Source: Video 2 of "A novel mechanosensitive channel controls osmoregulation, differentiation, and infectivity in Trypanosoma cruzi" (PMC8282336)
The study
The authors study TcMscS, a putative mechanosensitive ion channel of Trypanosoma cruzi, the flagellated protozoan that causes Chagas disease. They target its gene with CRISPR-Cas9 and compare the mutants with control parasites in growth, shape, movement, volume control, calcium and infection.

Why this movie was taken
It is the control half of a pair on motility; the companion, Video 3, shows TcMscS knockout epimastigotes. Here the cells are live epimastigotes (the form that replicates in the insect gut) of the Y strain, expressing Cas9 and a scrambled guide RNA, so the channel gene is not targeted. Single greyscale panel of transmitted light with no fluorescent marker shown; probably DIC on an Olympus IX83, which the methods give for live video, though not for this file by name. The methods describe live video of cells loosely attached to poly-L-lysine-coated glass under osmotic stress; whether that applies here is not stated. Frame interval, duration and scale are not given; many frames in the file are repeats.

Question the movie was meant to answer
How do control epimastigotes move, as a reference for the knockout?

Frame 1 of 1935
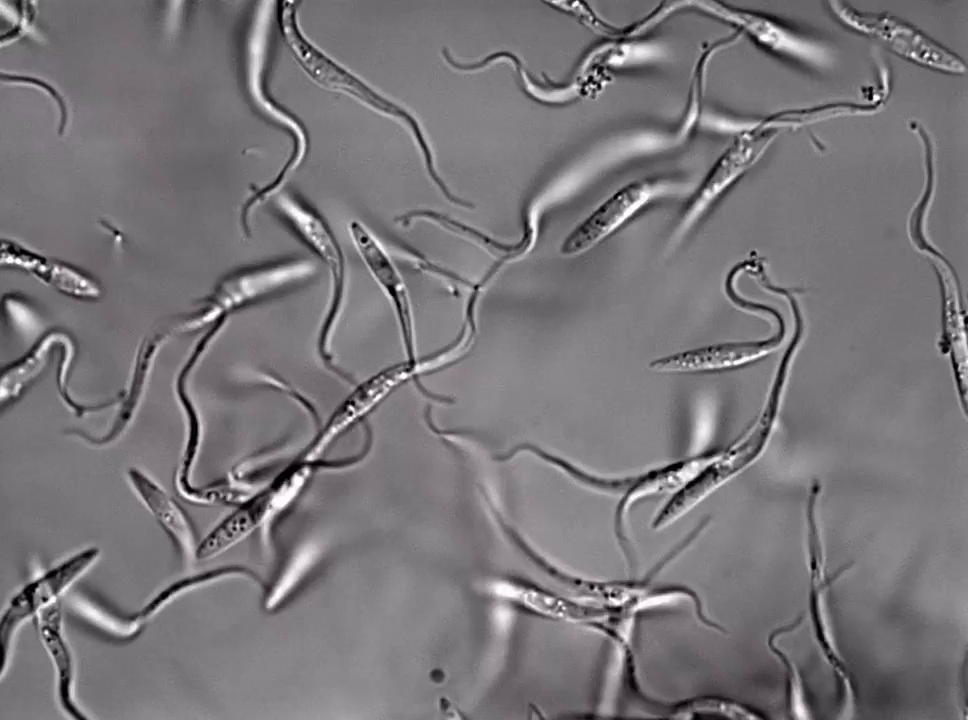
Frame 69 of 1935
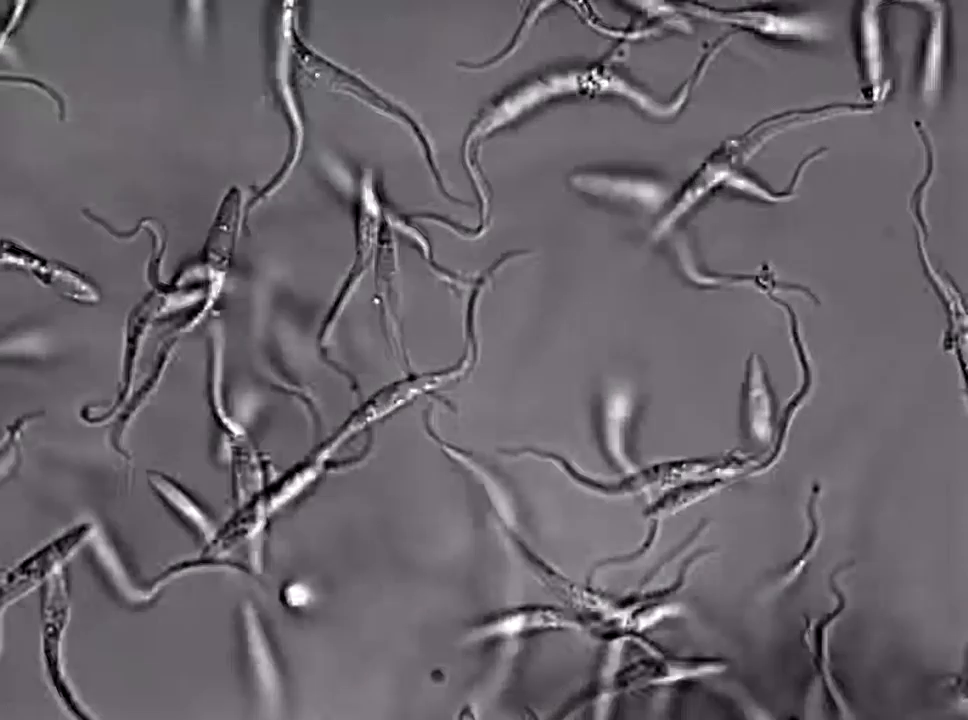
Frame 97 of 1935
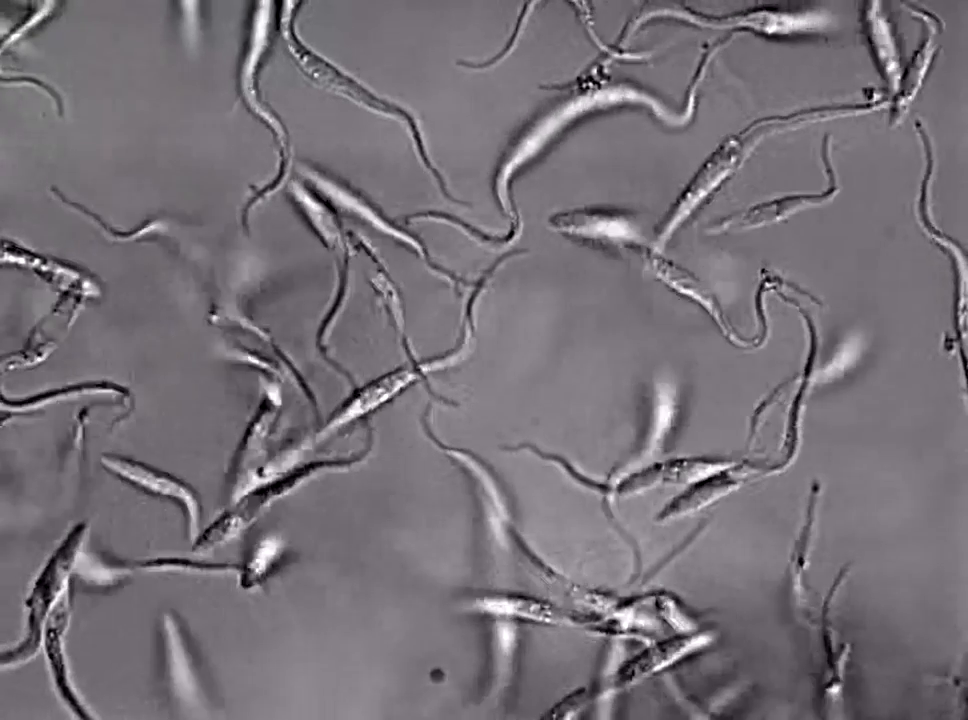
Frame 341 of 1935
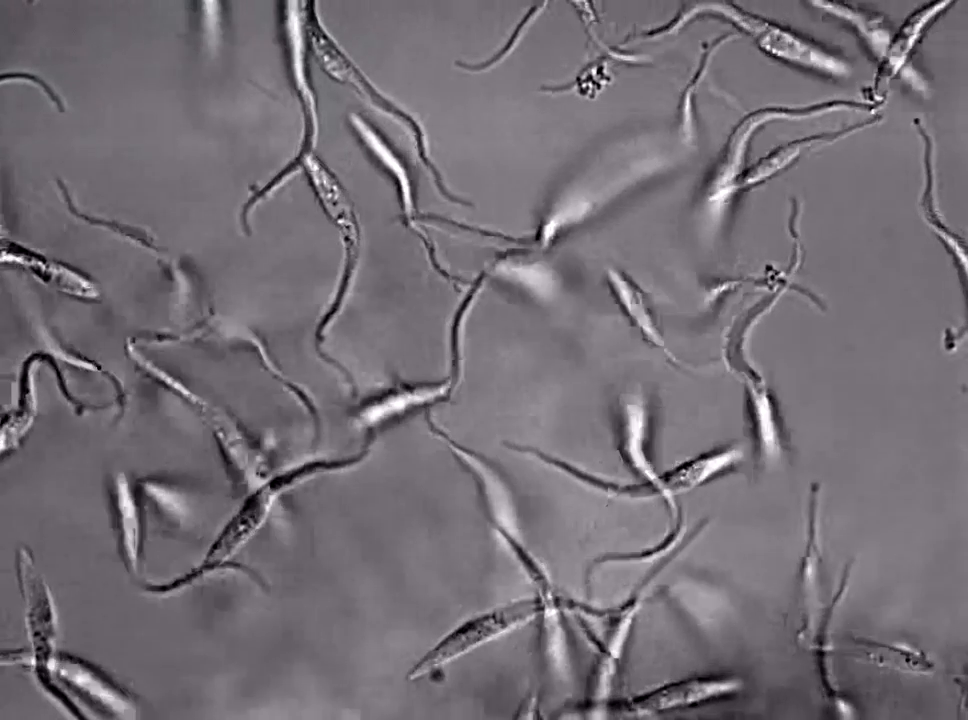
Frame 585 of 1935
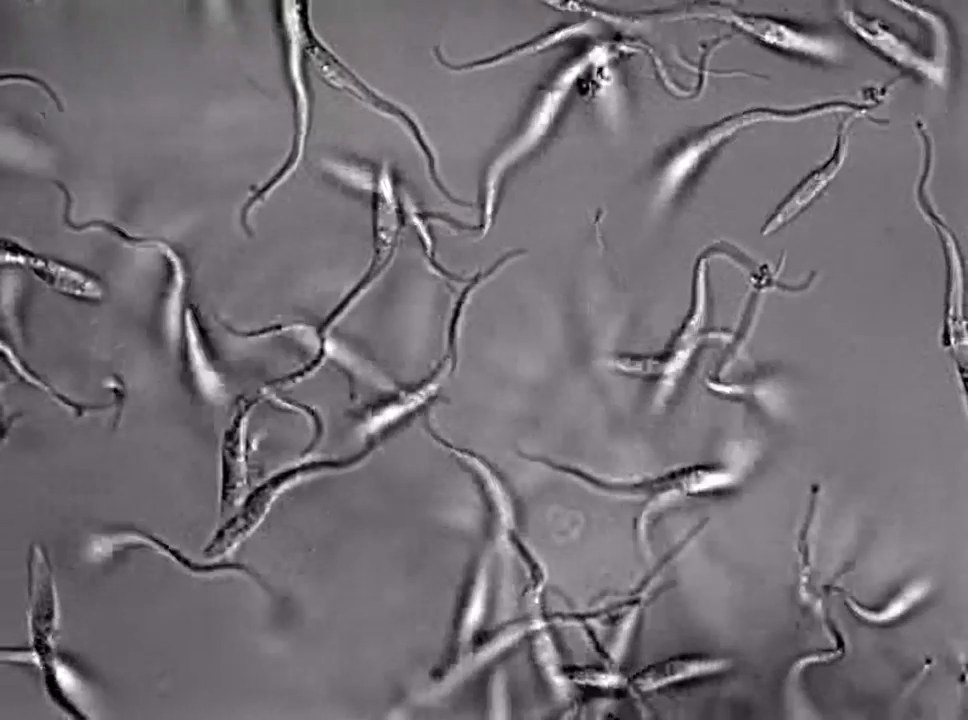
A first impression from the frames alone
Flagellum gripped at a bead short of its tip, with a distal tail that stays put. Seen: a small particle or thickening sits just before the end of this flagellum, and a short curved tail continues past it. Bead and tail stay in nearly the same place from the first frame to the last. The shaft above changes curvature, most clearly at 1491-1513 when it swings to the other side and hooks into the bead. Late in the movie other bodies come to lie along the shaft (1712-1822) and the contact still holds. The notes do not discuss this cell. Established: trypanosomatid bends often start at the flagellar tip. Inference: if the end is immobilised, the bends above it must start on the proximal side of the grip or be imposed by body movement, so tethering could change the waveform as well as prevent travel.

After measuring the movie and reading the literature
Parasite held by its flagellum's end, not bead
One Chagas parasite stays moored for a whole movie by the last stretch of its flagellum, which lies almost still while the rest swings; midway it seems to come partly loose and settle again, with a speck at its new hinge.

What cannot be settled comes first. The movie cannot show contact with the glass, what the bead is made of, or where bends start; those need interference reflection, electron microscopy and full-rate imaging. Everything below concerns one cell and one episode.

The flagellum hanging from the top-edge cell behaves as moored. For the first three quarters of the movie the part beyond the bead wanders by about half a pixel, near the 0.3 px of a debris clump, while the shaft above swings by 6-9 px. A second test agrees: the two tail sites stay within 2 px in 100% and 88% of samples, four shaft sites in 13-67%. Against perfect stillness, the distal site scattered 1.48 px in that test, and the tail nearest the bead followed the shaft weakly.

Two parts of the first reading need correcting. The bead was not the sole grip: until about 1469 flagellum on both sides of it was nearly still, with the bead to one side. Nor was the hold unbroken. At 1477-1541 the shaft swung across, the tail straightened, and its far end faded and returned. Debris and four other segments did not fade, so focus is an unlikely cause. Later the tail lay close to its old track with the bead at the hinge. I infer distal adhesion along a length, partly lost and regained; lifting was not seen directly.

The bead is probably a particle on the glass, but I hold this at only 60%. It was hidden during the key frames, and similar spots touch flagella in 6 of 16 windows I chose, which suits either sticky particles or membrane pads.

Other flagella do not repeat the whole picture. Stillness at the same threshold was met by 4 of 13 other control segments and 4 of 14 knockout segments, so no control-knockout difference is claimed.

The inference about bend initiation is only partly supported. No bends are resolved in the held tail, so visible bending is proximal, but sampling gave no usable lag, and active bending cannot be separated from movement of the body.

In the text passages and figures I looked at, the paper uses the movie only for reduced knockout motility (figures). The behaviour is known: T. cruzi epimastigotes adhere by the flagellar tip, beat while anchored and can shift their pivot. Lateral adhesion along the flagellum is described for Leishmania. What remains is a single unforced loosening and resettling, a minor detail.

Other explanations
1. Focal grip at the bead only (first reader). For: bead is the hinge from about 1541. Against: before 1469 flagellum proximal to the bead was also nearly still; the tail beyond it is still. About 10%.
2. Bead is a flagellar membrane swelling or anchoring pad (a rival for the bead's nature, compatible with adhesion). For: micron-long pads are known on nanotubules; spots recur in 6 of 16 windows. Against: it sat about 6 px to one side of the flagellum before 1469 and its dark spot kept nearly the same place (253,187 to 253,188) when the shaft shifted. About 35%; EM or a membrane dye needed.
3. Tail belongs to another cell or a shed fragment. For: immobile, with a sharp kink at 1501-1525. Against: continuous line and contrast through the bead in most frames; it shifted in the same episode as the shaft. About 6%.
4. Frozen frames, drift, focus. Against: minimum mean difference between samples 9.7; shaft moves in the same crop; debris sharp and steady. Less than 2%.
5. Distal paralysis without sticking. Against: fixed place on the field while the cell swings. About 3%.

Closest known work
NEAREST: PMC10032539 (opened, passages): epimastigotes adhere by the anterior flagellar tip; nanotubules with micron-wide anchoring pads form under flow; the distal end stays attached during flagellar movement; beating resumes while tethered; the pivot can migrate. Same: distal anchorage, active flagellum, moving pivot. Differs: no flow is stated here, a length of flagellum is still, and a spot lies beside it. Left as new: one unforced partial loosening and resettling, a minor detail.
PMC10734937 (opened, passages): review; T. cruzi attaches at the flagellar tip, with altered flagellar dynamics.
PMC11520290 (opened, passages): Crithidia adhesion; states that L. mexicana sometimes adheres laterally along the flagellum.
PMC13340794 (opened, passages): flagellar-tip cAMP and T. cruzi adhesion.
PMC4636178 (abstract only): epimastigote swimming tracks. PMC9536576 (abstract only): tip-to-base waves in T. brucei.

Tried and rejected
Wave direction from lags along the shaft: sampling too sparse. Persistent-ridge map suggested more still thread in control than KO (30 pieces, 1334 px, versus 17 and 577 px), but it includes bodies, debris and the camera spot, and the perpendicular-offset test gave 4 of 13 versus 4 of 14; my earlier 'numerous others immobile' and 'fewer in KO' statements are withdrawn. Two-dimensional template persistence gave 97% within 2 px for the bead tail and debris, but only 6-70% for the other 14 windows; straight pieces can match anywhere along their own length, so this was replaced by a check. Bead template after 1477: the shaft covers it. Debris2, debris3 and 'particle' were too often crossed to be references. The automatic tip tracer failed in the block from frame 641.

